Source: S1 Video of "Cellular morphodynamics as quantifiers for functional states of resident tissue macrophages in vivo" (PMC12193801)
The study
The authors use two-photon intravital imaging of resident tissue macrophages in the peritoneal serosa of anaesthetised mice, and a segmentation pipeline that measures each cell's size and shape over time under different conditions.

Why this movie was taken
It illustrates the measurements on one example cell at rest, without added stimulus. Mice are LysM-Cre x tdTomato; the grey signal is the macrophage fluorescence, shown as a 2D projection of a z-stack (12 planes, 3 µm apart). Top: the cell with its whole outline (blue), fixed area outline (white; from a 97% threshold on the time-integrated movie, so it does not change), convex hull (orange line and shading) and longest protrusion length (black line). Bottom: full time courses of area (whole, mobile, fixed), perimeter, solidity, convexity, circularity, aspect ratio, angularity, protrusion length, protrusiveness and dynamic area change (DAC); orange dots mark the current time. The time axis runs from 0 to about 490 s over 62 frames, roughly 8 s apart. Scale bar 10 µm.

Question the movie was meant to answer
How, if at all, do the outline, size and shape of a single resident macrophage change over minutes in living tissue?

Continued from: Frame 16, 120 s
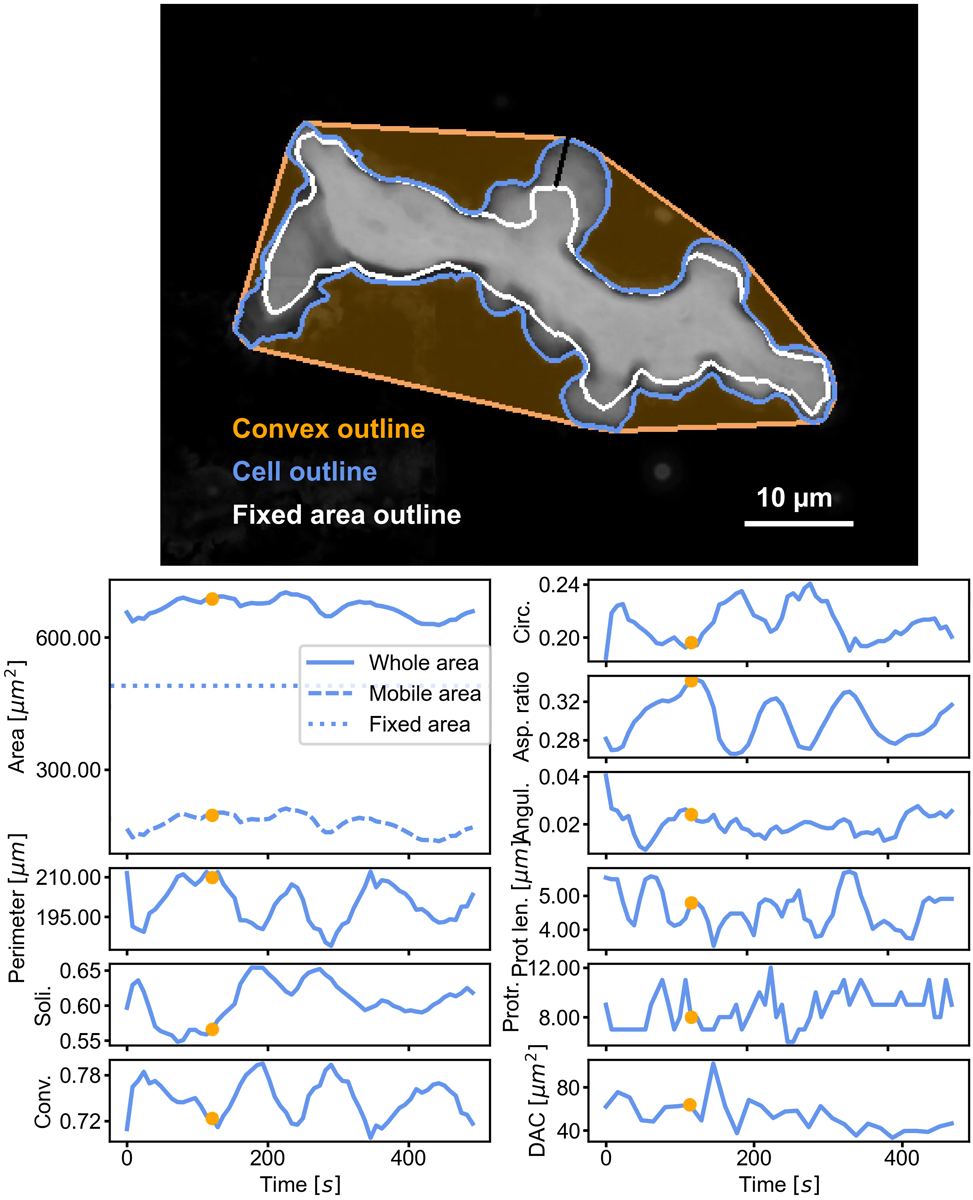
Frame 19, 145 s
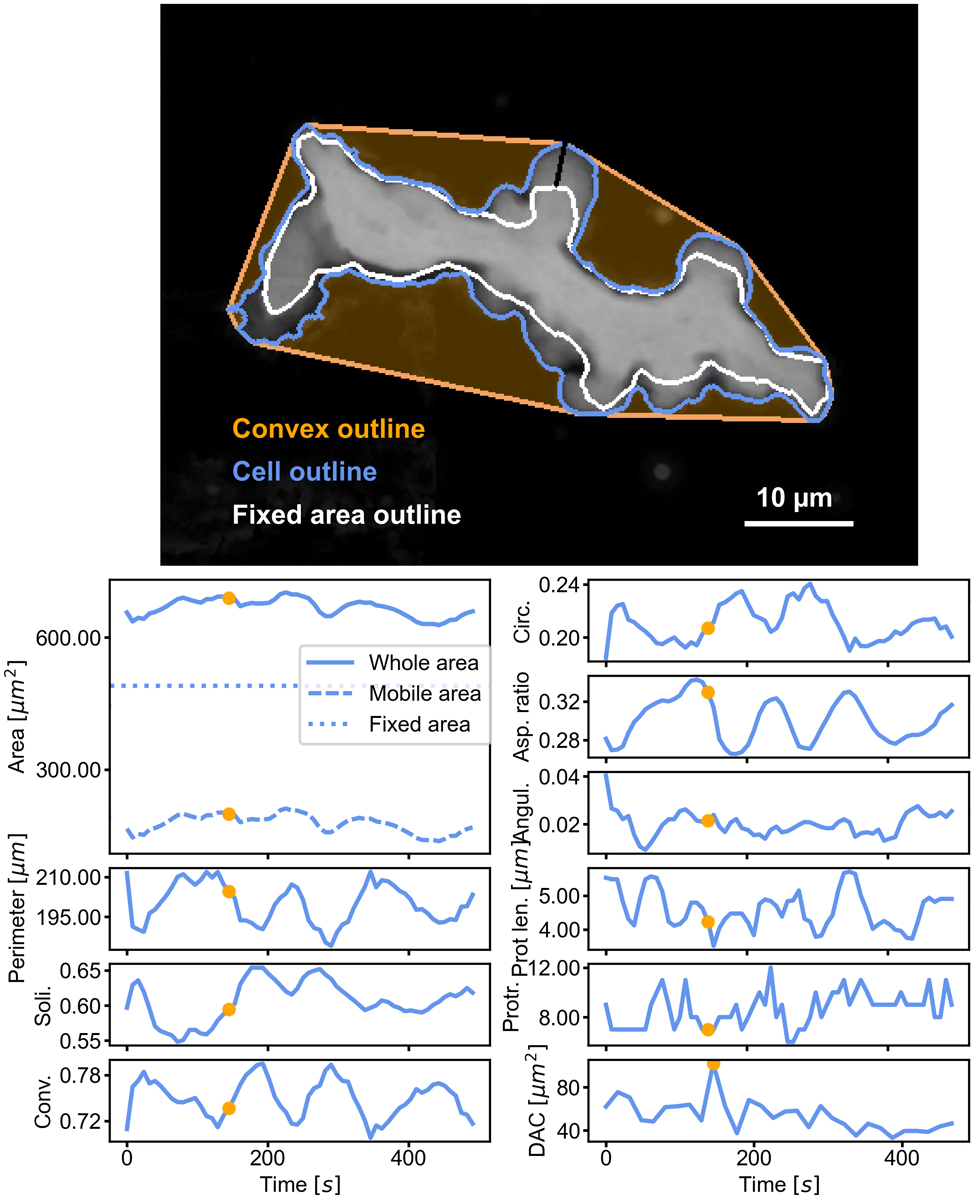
The macrophage now broadens its margin by filling a recess, rather than reaching further. The foot draws back steadily, by over 1 µm across the interval, and by 137 s the cleft between it and the newest bulge closes into one broad shelf. Dim tdTomato supports membrane spreading from the cleft's sides, but a dark patch persists inside the shelf, so a very thin sheet, or a gap included by the segmentation, remains possible.

Between the foot and far tip, another rounded edge advances up to 2 µm. The mid-flank lobe slims by about 1 µm on its far flank, and its tip recedes slightly, to about 4.2 µm. Area therefore stays near 690 µm², while solidity rises to about 0.60 and perimeter falls to about 204 µm, consistent with local spreading and withdrawal offsetting each other.

Between 129 and 145 s about 49 µm² of margin is exchanged (DAC), below the roughly 60 µm² of the three preceding 16-s steps. The cell is filling and trimming its edge slowly here, not in a burst.

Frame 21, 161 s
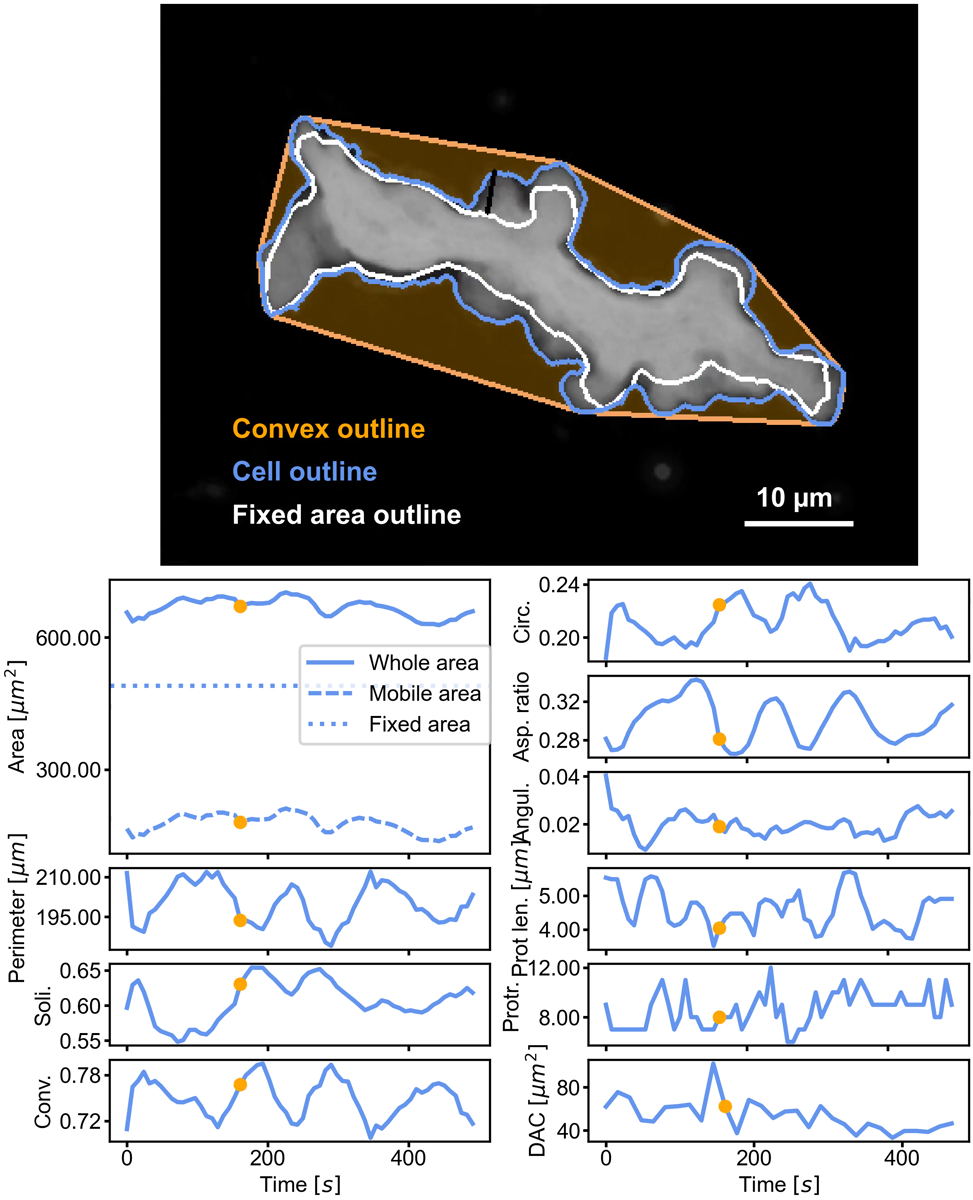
The macrophage reassigns its reach within the mid-flank lobe. The tip withdraws about 1.5 µm and the far flank narrows, while the near shoulder rises about 2 µm, first as a point at 153 s and then as a squared bulge that carries the longest protrusion (about 4.0 µm). Dim tdTomato fills the shoulder, supporting real protrusion; a shift in actin assembly or pressure from a contracting tip could drive it. The far tip advances about 1 µm.

The ragged skirt around one arm of the forked end persists at 153 s but is gone by 161 s, leaving the steadily labelled arm. It loses nearly 3 µm within 8 s, and a straight-edged haze outside the cell beside it vanishes in the same frame, so a change in background or image processing is likelier than rapid retraction. The skirt covered about 23 µm², more than the whole net fall in area, from about 690 to 672 µm²; without it the cell would have grown slightly. It also supplies part of the rise in solidity to about 0.63.

Margin exchange over these 16 s is the highest in the record (DAC about 100 µm²). Roughly a quarter of it is the skirt, but the rest, mainly in the mid-flank lobe and far tip, is still a large rearrangement.

The cleft beside the foot reopens, so its closure at 137 s was either a transient thin sheet or a segmentation-bridged gap, not lasting spread.

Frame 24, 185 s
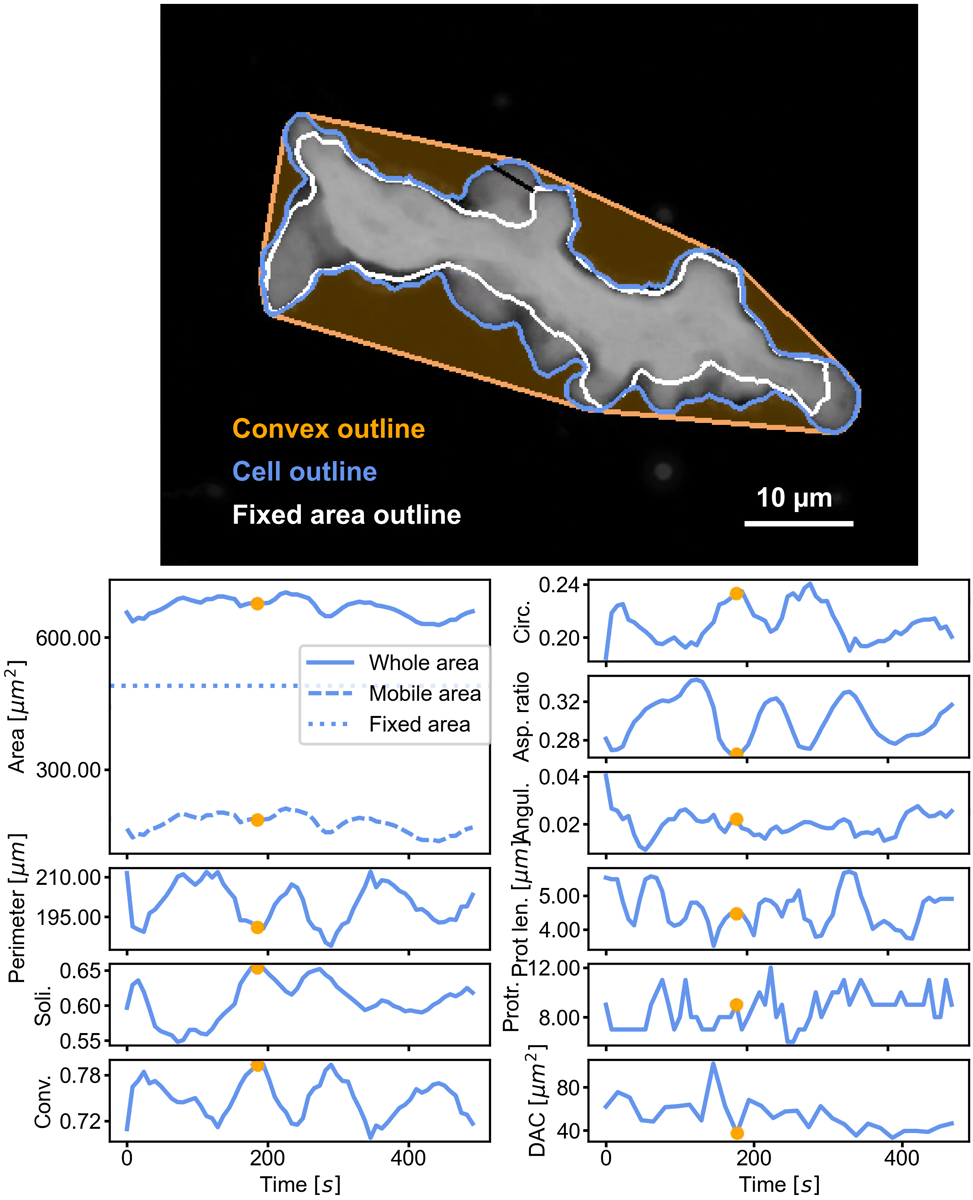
The macrophage completes the switch of reach within its mid-flank lobe and then quietens. The old tip sinks steadily, by about 1 µm by 169 s and over 2 µm by 185 s, when it lies near the fixed outline. The near shoulder grows at the same time: it spreads sideways by over 1 µm by 169 s, then its crown rises about 1 µm by 177 s. It becomes a smooth dome filled with dim tdTomato and now bears the longest protrusion (about 4.5 µm). Simultaneous gain and loss fit cytoplasm passing from a contracting tip into the shoulder, but newly placed actin assembly fits equally well.

The far tip advances about 1.5 µm as a rounded, tdTomato-filled cap, mostly by 169 s, slowing to nearly zero by 185 s. The neighbouring lobe withdraws about 1 µm toward its fixed outline, while the newer concave-flank bulge pushes out by about 1 µm beside the foot. Area rises only to about 678 µm², while solidity peaks near 0.65 because the cell has shed outlying margin and its hull has shrunk. The outline moves little after 177 s, suggesting a brief lull in margin turnover.

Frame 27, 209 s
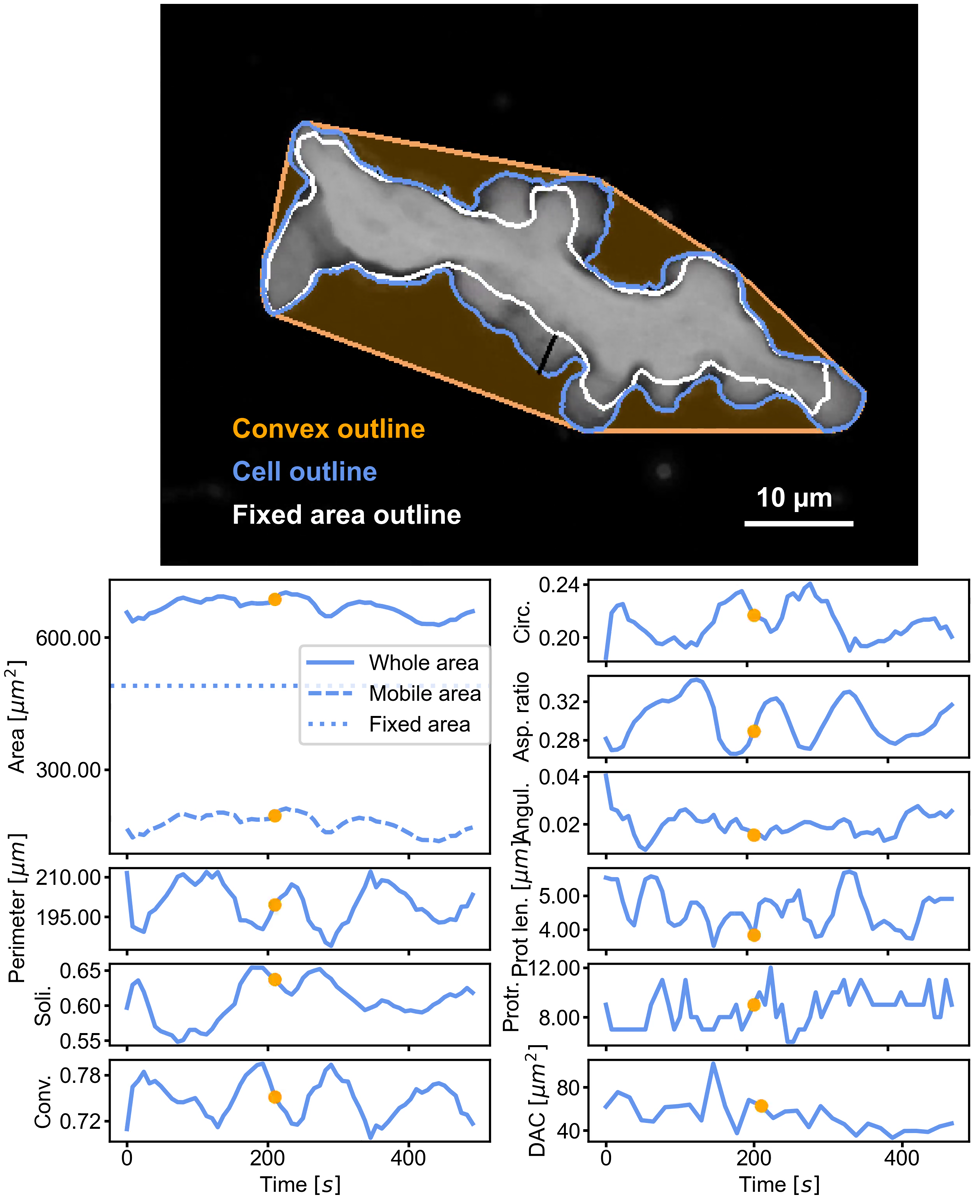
The macrophage's lull ends: it shifts growth within the mid-flank lobe again, now to the far flank, and reopens the foot. The far flank swells by 193 s and stands about 3 µm further out by 209 s. Dim tdTomato fills it, supporting real protrusion at roughly 8 µm/min. The near-shoulder dome recedes about 1 µm, but only after 193 s. Here gain starts before visible loss, which argues against cytoplasm simply being squeezed out of the dome; local actin assembly is probable, though pressure-driven bulging remains possible.

The foot pushes out about 2 µm, mostly between 193 and 201 s, into a rounded, tdTomato-filled knob. Alongside it, the rim toward the far tip becomes more scalloped. Area climbs only to about 686 µm², while perimeter reaches about 199 µm and convexity falls to 0.75. The longest protrusion, now on the concave-flank bulge, measures just 3.8 µm, so the cell is making several short extensions around a stationary body.

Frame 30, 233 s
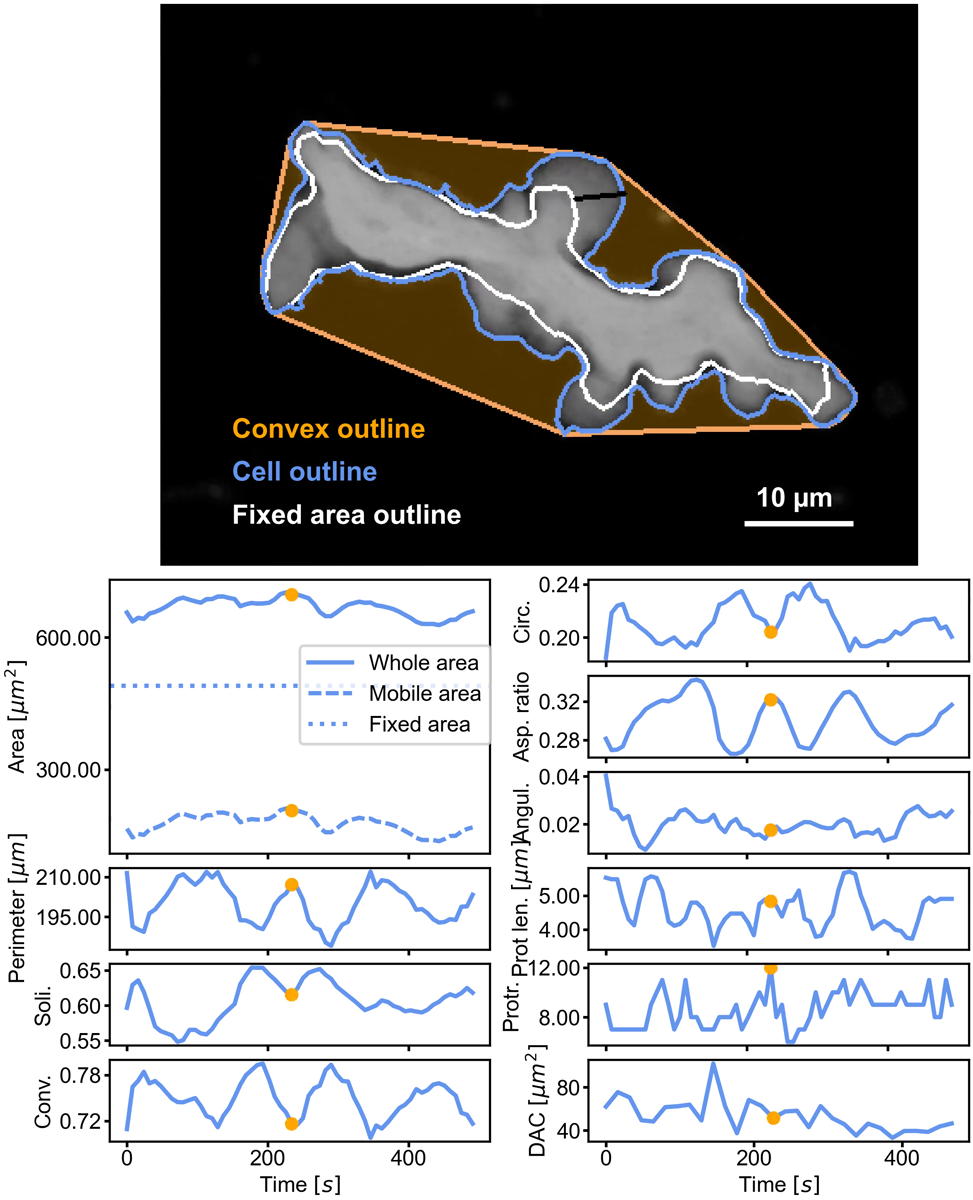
The macrophage brings the growth of its mid-flank lobe back to the tip and reaches close to its largest footprint of the record, about 700 µm². The tip rises about 1.2 µm by 217 s, then slows to total roughly 2 µm, while the far flank adds about 1 µm and stalls. The near shoulder shrinks to a small notched ledge in the same intervals, so cytoplasm may be moving toward the rounded, tdTomato-filled tip. Relocated actin assembly could also explain this; the fast-then-slow advance leaves pressure-driven bulging possible.

On the opposite flank, the older bulge squares outward by about 1 µm as its newer neighbour withdraws by a similar amount. The foot broadens, the scallops beside it project further, and the far tip retracts nearly 1 µm. Convexity falls to about 0.72, reflecting these deeper indentations. Protrusions jump from nine to twelve only at 233 s, when the outline barely changes, so small bumps crossing the counting criterion probably explain much of that rise.

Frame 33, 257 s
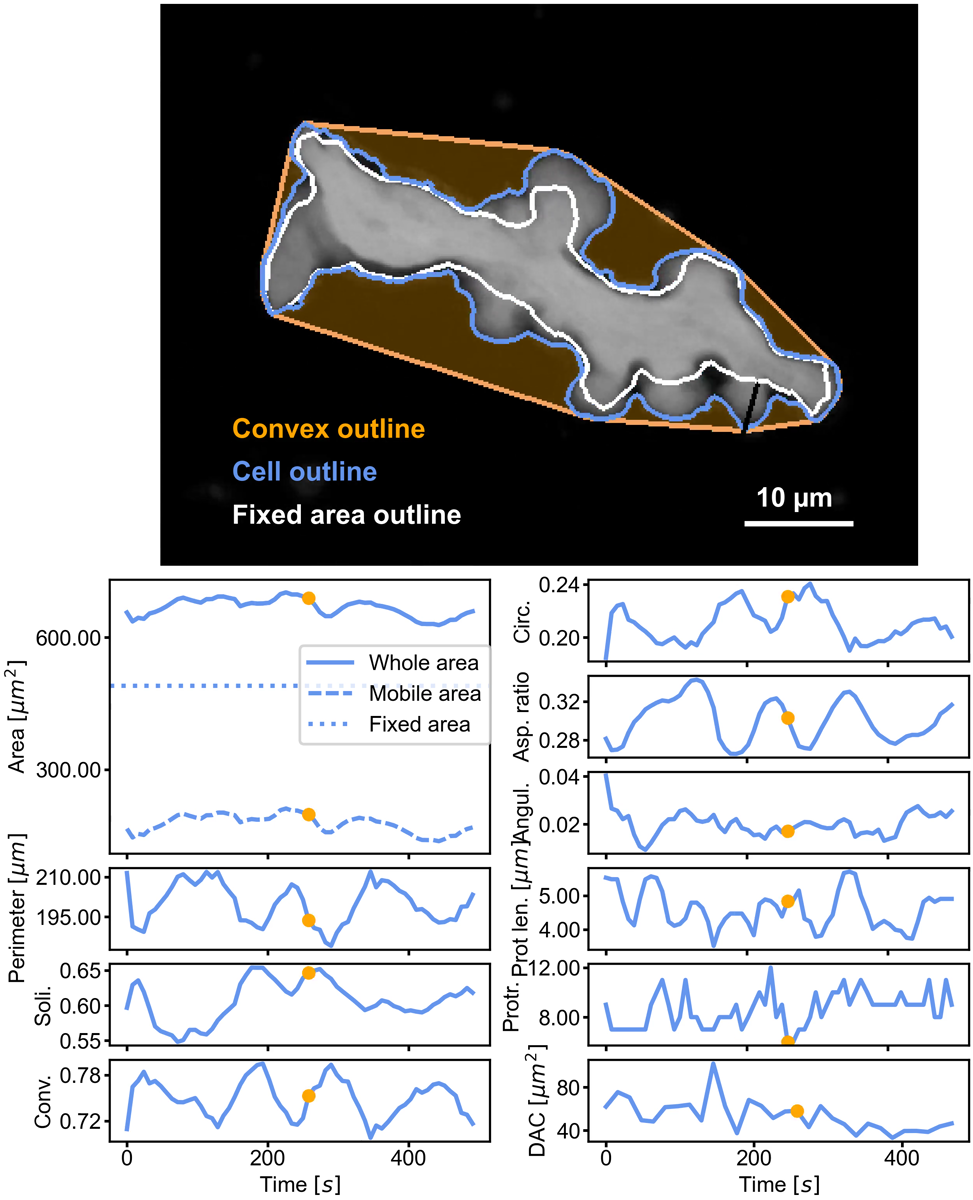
The macrophage is drawing in its outermost reaches while extending between them, so its span contracts with little loss of footprint. The far tip and foot each withdraw about 1.3-1.5 µm, the tip mostly by 249 s; the mid-flank lobe's far flank recedes nearly 1 µm after 241 s. Area falls only to about 690 µm², but the smaller hull lifts solidity to about 0.65.

The scallop nearest the far tip lengthens over 1 µm, mostly after 249 s, becomes pointed and carries the longest protrusion (about 4.8 µm). Cytoplasm may be redistributed from the adjacent tip, though focused actin assembly fits the late pointed growth better than pressure alone.

The two scallops widen toward each other and their cleft closes by 257 s. A dark patch inside makes segmentation bridging as plausible as spreading, so perimeter's fall to about 194 µm may be partly artificial. Protrusions drop from twelve to eight already at 241 s with little outline change, supporting the view that the peak came from marginal bumps.

